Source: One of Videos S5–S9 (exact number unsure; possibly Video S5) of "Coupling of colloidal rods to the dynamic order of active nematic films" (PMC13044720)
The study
The authors place magnetic rods in the water about 5 µm above a cell-free film of microtubule bundles driven by kinesin motors at an oil–water interface. They track the rods to study the film's flows, its local alignment direction (the director) and the forces it generates.

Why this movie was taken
It belongs to a set in which a magnetic field first turned a rod away from the local director and was then removed, before the movie starts. Rods are 10–30 µm long and about 0.4–0.5 µm wide; the type and length of this one are not certain. Single panel, grey scale, with contrast enhanced to show the film's texture: the streaks follow the microtubule alignment, and the rod is the straight object near the centre. Images in this set were acquired at 1 or 2 frames per second, depending on the video; some frames in this file are repeats. No clock or scale bar is visible.

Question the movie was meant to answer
Once the field is off, what happens over time to the rod's orientation relative to the surrounding film texture, and does the rod affect that texture?

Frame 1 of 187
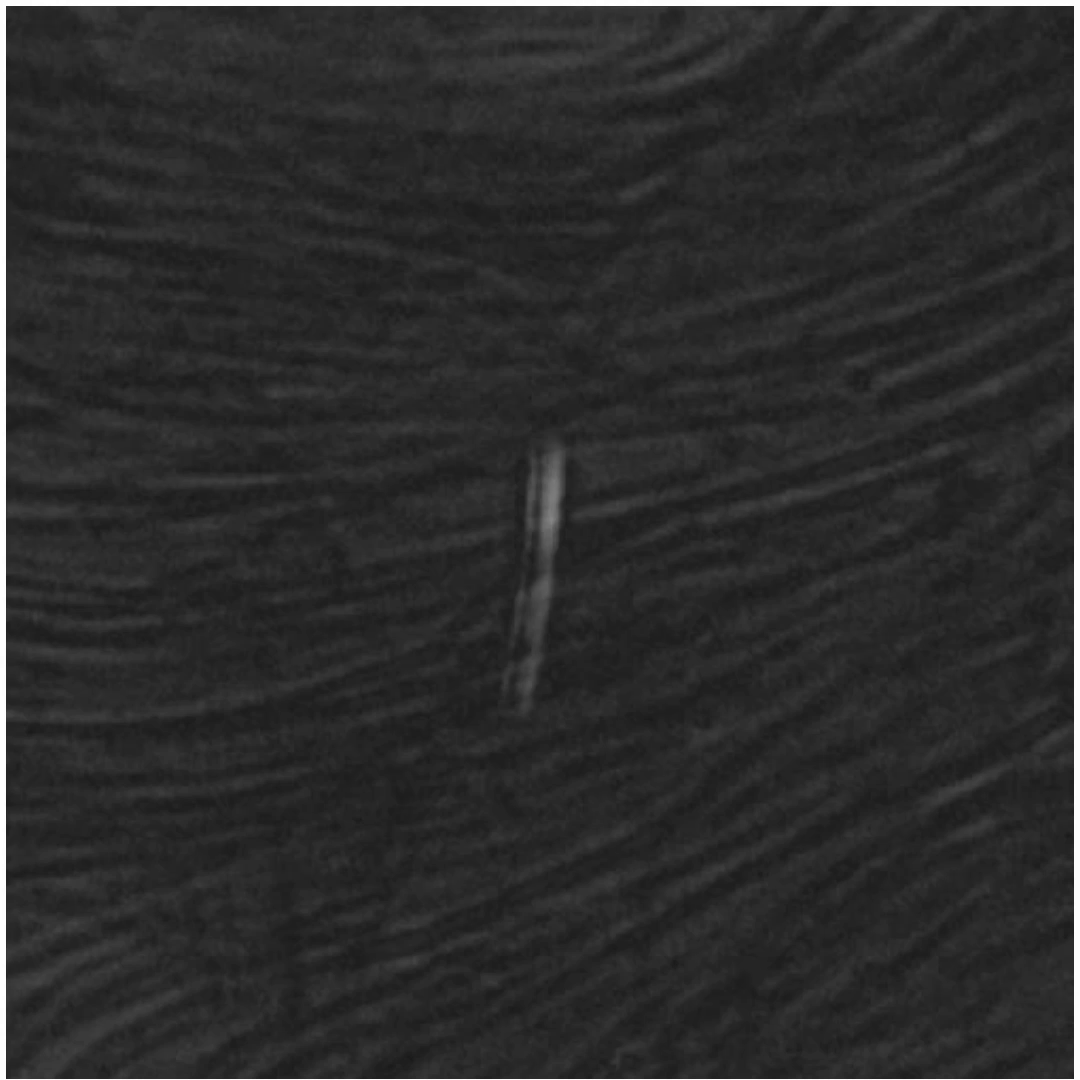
This is a cell-free active nematic: bundled microtubules packed into a thin layer at an oil–water interface and driven by kinesin. In such films, motor clusters typically bridge neighbouring filaments and use ATP to slide antiparallel ones apart, so bundles extend along their length. That extensile stress makes aligned regions unstable to bending, and bends can grow until they create defects and sustain chaotic flow. The rod sits in the water about 5 µm above and has no motors, so the film should act on it mainly through the water its flow drags along. Viscous torque from shear and stretching, or an elastic torque if the rod distorts the alignment, could turn it. With the field off, the test is whether it returns to the director, and whether the film yields to it.

Here the rod stands steeply across the microtubules, roughly 70° from the neighbouring streaks, consistent with the earlier magnetic turn. The film is well aligned but gently bent: bundles run nearly straight on one side of the rod and curve upward on the other, with a kink beyond its upper tip that could be a sharper bend or a forming defect. Streaks continue on both sides of the rod without obviously wrapping around it, so any imprint on the film is weak or unresolved. One frame cannot show flow or torque.

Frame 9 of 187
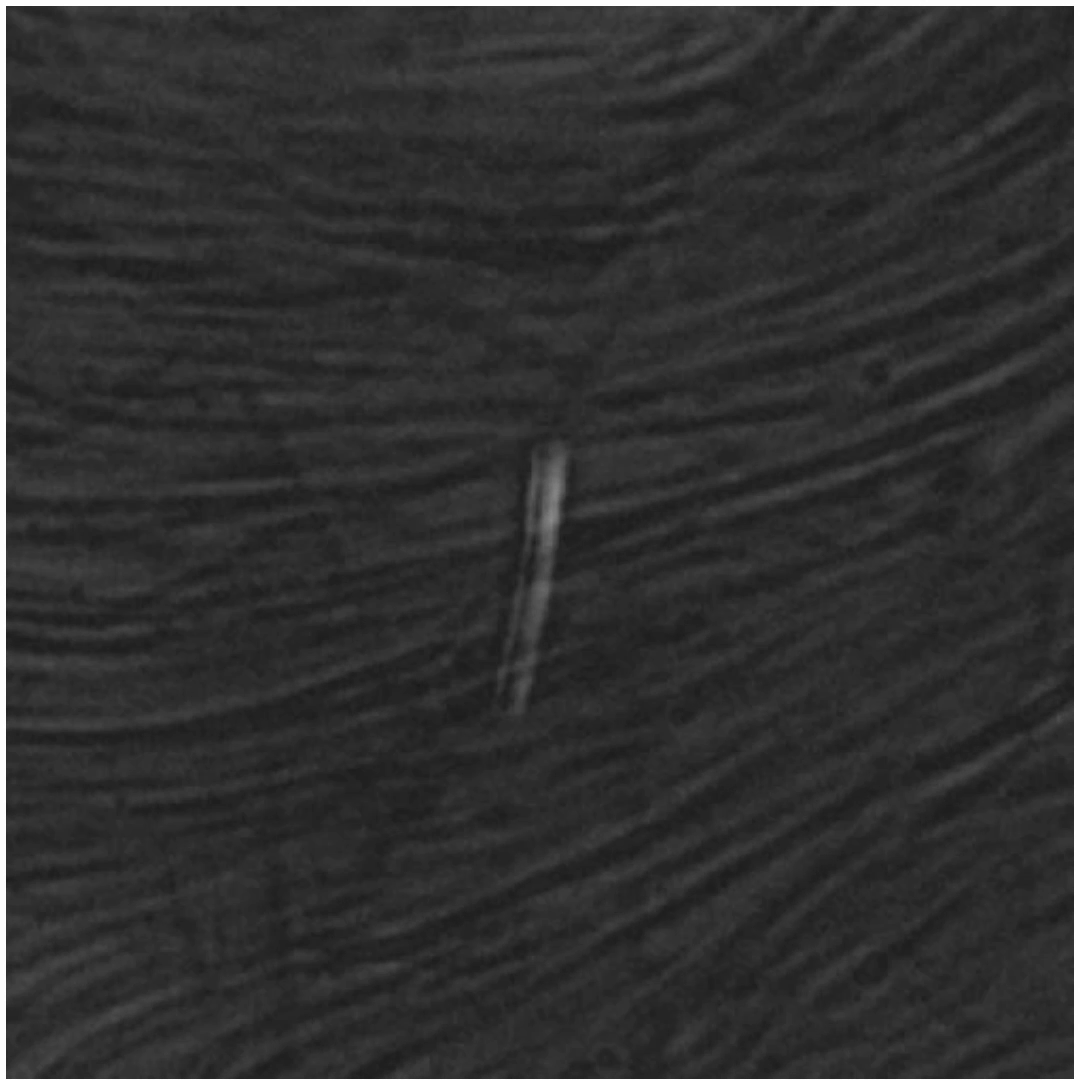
The rod may be starting to relax toward the microtubules. It turns by only about 2°, with its upper end moving slightly toward the side where bundles curve upward and its lower end the opposite way, while its centre stays nearly still. The small tilt builds up across the interval and narrows the angle to the neighbouring streaks. Turning almost in place suggests a torque, perhaps from shear or stretching in the water the film drags along, or from elastic resistance in the alignment. Thermal rotation could also account for so small a change in a few seconds, so the cause is open.

The microtubule film keeps the same bend while some bundles shift slightly, so its large-scale alignment changes more slowly than its local streaks. The kink beyond the upper tip persists and now looks more like a seam of sharp bend than a defect core. Its closeness to the tip could mean the rod helps maintain it, but the film's own bending could equally have made it.

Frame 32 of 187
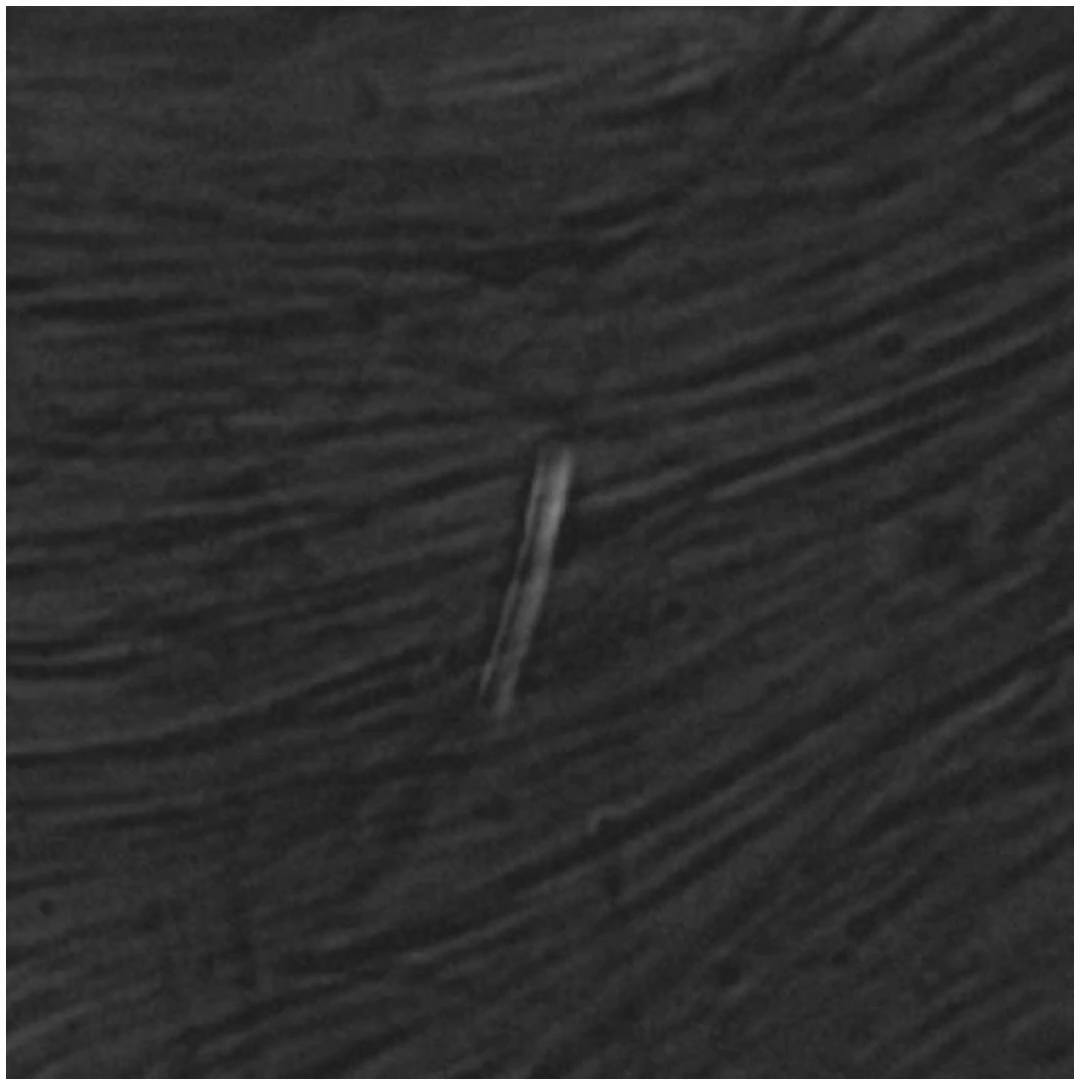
The rod is now clearly turning back toward the microtubule alignment, by about 5–6° more. Its upper end keeps moving toward the upward-curving bundles and its lower end the opposite way, while its centre barely moves. The turn builds up gradually and without an obvious reversal, so a sustained torque is more likely than thermal rotation, although a fluctuation of this size is possible for a rod this small.

The film is turning too, and in the opposite sense to the rod: bundles on both sides steepen by about 4°. The angle between rod and director, now a little under 60°, is therefore closing from both sides. This could be mutual: an elastic torque turning the rod while its reaction, or the rod's drag, reorients the nearby film. But bundles far from the rod steepen as well, so the film's own flow may do it. A film simply rotating this way would carry the rod away from where it is heading, so rotation of the water alone cannot explain the rod's turn. The bundles above and below the rod also edge toward it, which is the inflow across the alignment that a stretching film would show. The kink beyond the upper tip persists and stays at the tip, so the rod may help maintain it.

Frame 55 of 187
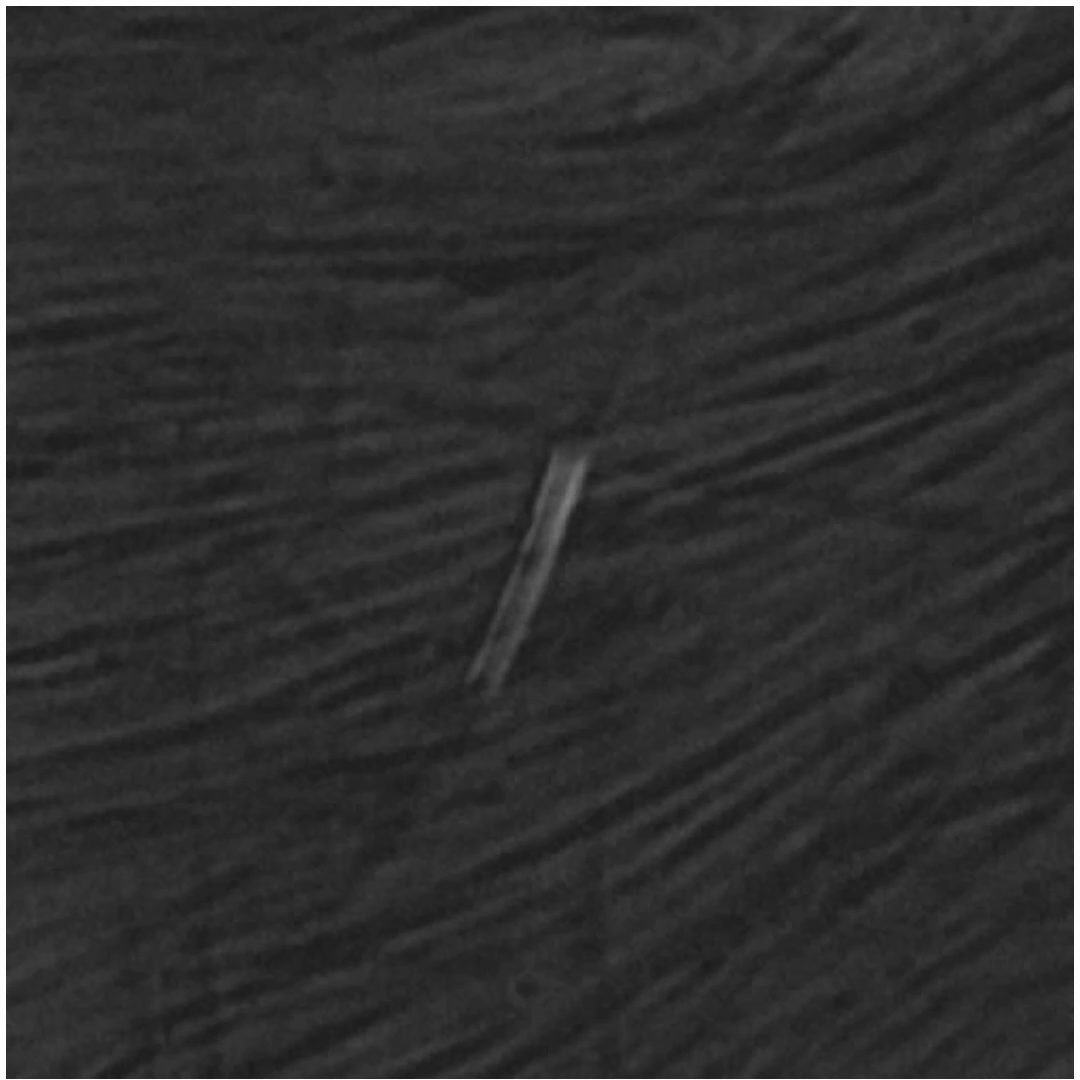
The rod keeps relaxing toward the microtubule alignment, turning another 6–7° at a slightly faster pace than before. Its upper end still moves toward the upward-curving bundles, its lower end the opposite way, and its centre shifts little. Steady turning in one direction makes a sustained torque the better explanation and a chance thermal drift less likely. About 50° remains to the neighbouring bundles, and most of the closing now comes from the rod.

The film's motion changes near the end of this interval. Bundles on the flatter side, which had been drifting downward, reverse and begin to move up, and bundles on both sides stop steepening. Because the change spans the whole flatter side, it is probably a turn in the film's own flow and not a response to the rod.

Throughout, bundles above and below the rod converge on it while the flatter side slides outward along its length. This is direct evidence that the film is stretching along the alignment and being drawn in across it, so the water it drags should help turn the rod; an elastic torque remains possible. A large faint particle on the upward-curving side moves down, against the local bundles, so such particles need not share the film's flow.

The sharp bend at the upper tip persists and shifts with the tip while streaks beside it drift away. That suits a local imprint of the rod better than a bend carried along by the film.

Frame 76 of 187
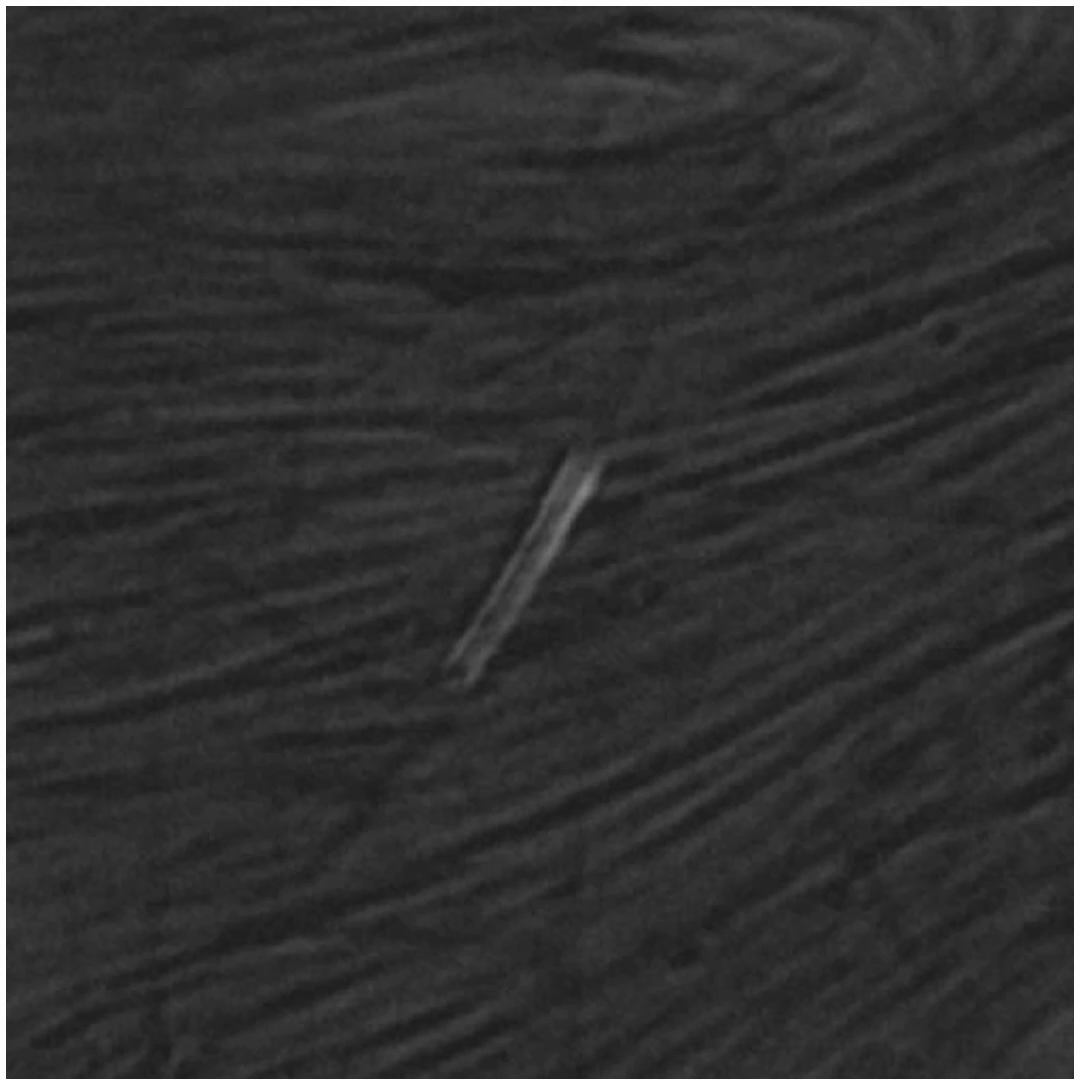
The rod turns faster now, about 10° compared with 7° over the previous, slightly longer interval, again about a nearly fixed centre. The film helps to explain this. Bundles on the flatter side are now moving up toward the rod and lose about 5° of slope, so the film has begun to rotate in the same sense as the rod instead of against it. Measured against the surrounding bundles, the gap closes from about 49° to 41°, no faster than before. The quickening therefore does not show a stronger aligning torque.

The bundles still converge on the rod from both flanks, so the film keeps stretching along its alignment. Yet the narrowing of the bundles is modest, roughly 0.4% per image, and stretching at that rate could turn a thin rod only about 0.2° per image near 45°. The rod turns about 0.7°. Film rotation adds a little, so viscous drag looks too weak on its own unless flow along the bundles is much faster than their texture reveals. This estimate leaves room for an elastic torque.

A faint seam, where the streaks kink, persists beyond the upper tip and keeps up with it, and another now shows more clearly beyond the lower tip. The rod may therefore be shearing or bending the film beneath it, though diffraction at the tips could contribute. Farther away, toward the upper right, the bundles already arched there curl more tightly, probably through the film's own bend instability and possibly a defect.

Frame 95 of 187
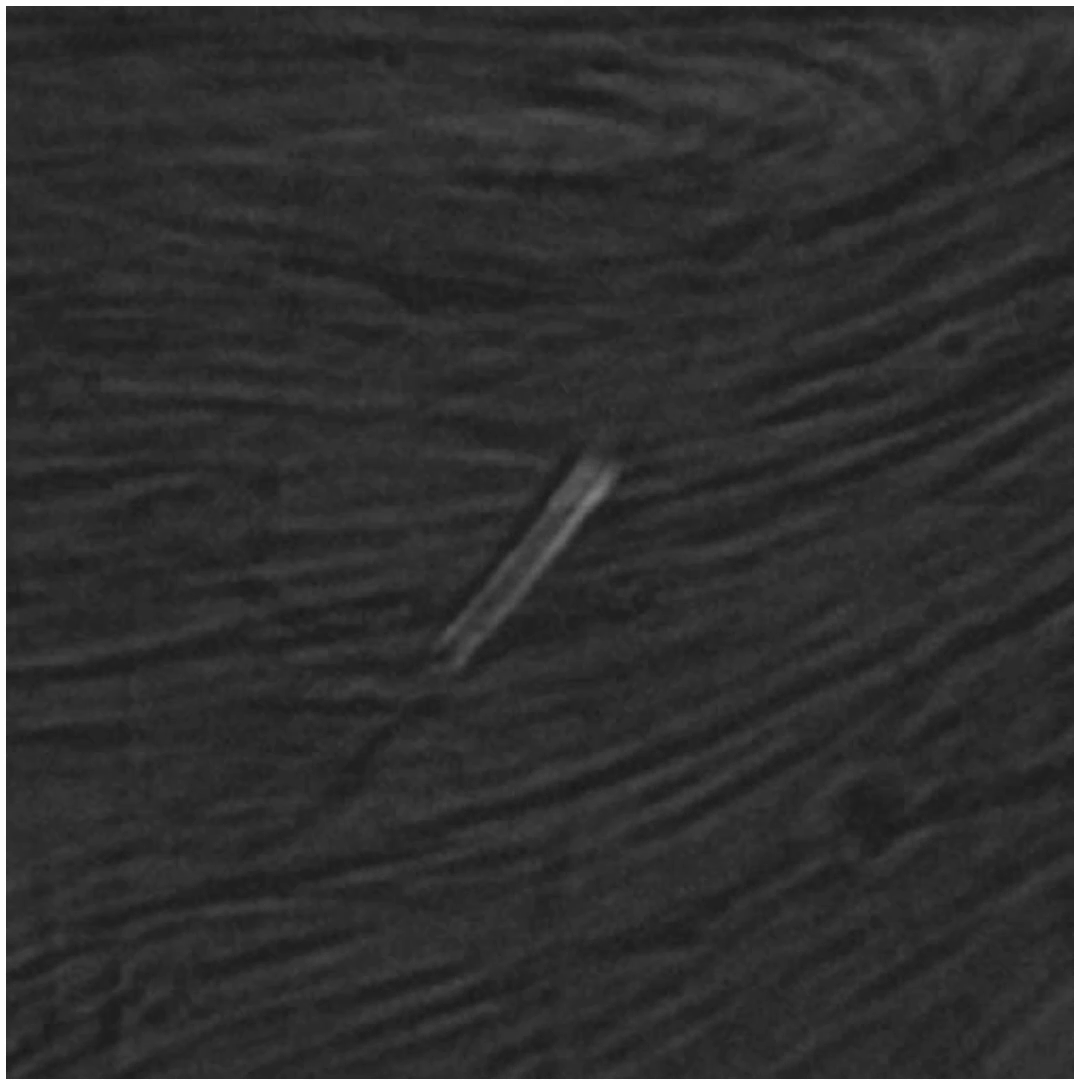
The rod continues to relax toward the microtubule alignment, turning about 8° and leaving roughly 35–40° to the neighbouring bundles. It keeps nearly the pace of the previous interval and still pivots about an almost fixed centre. However, the surrounding bundles turn about 3° in the same sense, mainly on the flatter side and below the rod, so the gap itself closes by only 4–5°. Relative to the film the relaxation has slowed by about a third. Stretching in the dragged water should change little around 45°, so a weaker closing at this angle suits a torque that falls with misalignment, such as an elastic one, although the film's activity may vary.

The lower seam in the film persists, looks better defined in this view and now meets the rod's lower tip almost in line with it. The rod has largely turned into line with the seam, whose own slope is shallower than the rod's by only a few degrees. Bundles still dip toward the upper tip and rise beyond it. Such lasting distortion at both ends favours a local imprint by the rod on the film, although a pre-existing bend line remains possible at the lower end, and the distant arch persists independently.

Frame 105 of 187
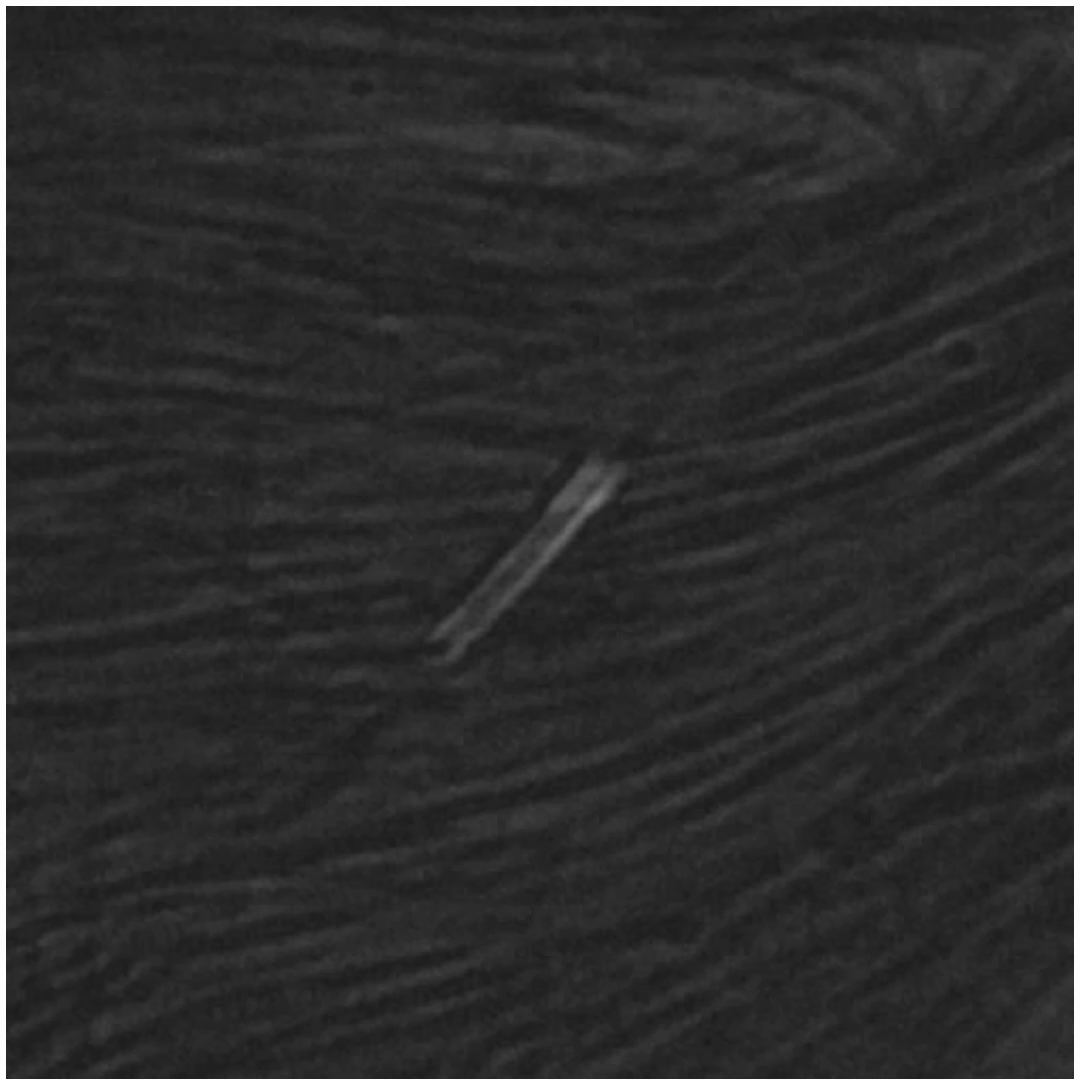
The rod is still relaxing toward the microtubule alignment, but much of this step is shared with the film. The rod turns 3–4° over this shorter interval, at little-changed pace, while the bundles around it turn about 2° in the same sense, most strongly far out on the flatter side and below the rod. The gap to them therefore narrows by only 1–3°, to roughly 31–36° depending on the side; bundles on the upward-curving side hold their slope best. The rod's steady lab turn thus overstates the aligning torque. Stretching water and an elastic contribution both remain possible. A small particle on the flatter side drifts outward roughly along the bundles while one on the upward-curving side hardly moves, in keeping with the film, whose flatter side slides outward much faster than the other.

The lower seam looks fainter, but its clarity comes and goes together with that of a distant particle, probably through focus or contrast. A better-defined view is therefore unsafe as evidence of a stronger imprint by the rod. Far from the rod, the arched bundles tighten into a sharper fold, possibly a defect forming through the film's own bend instability.

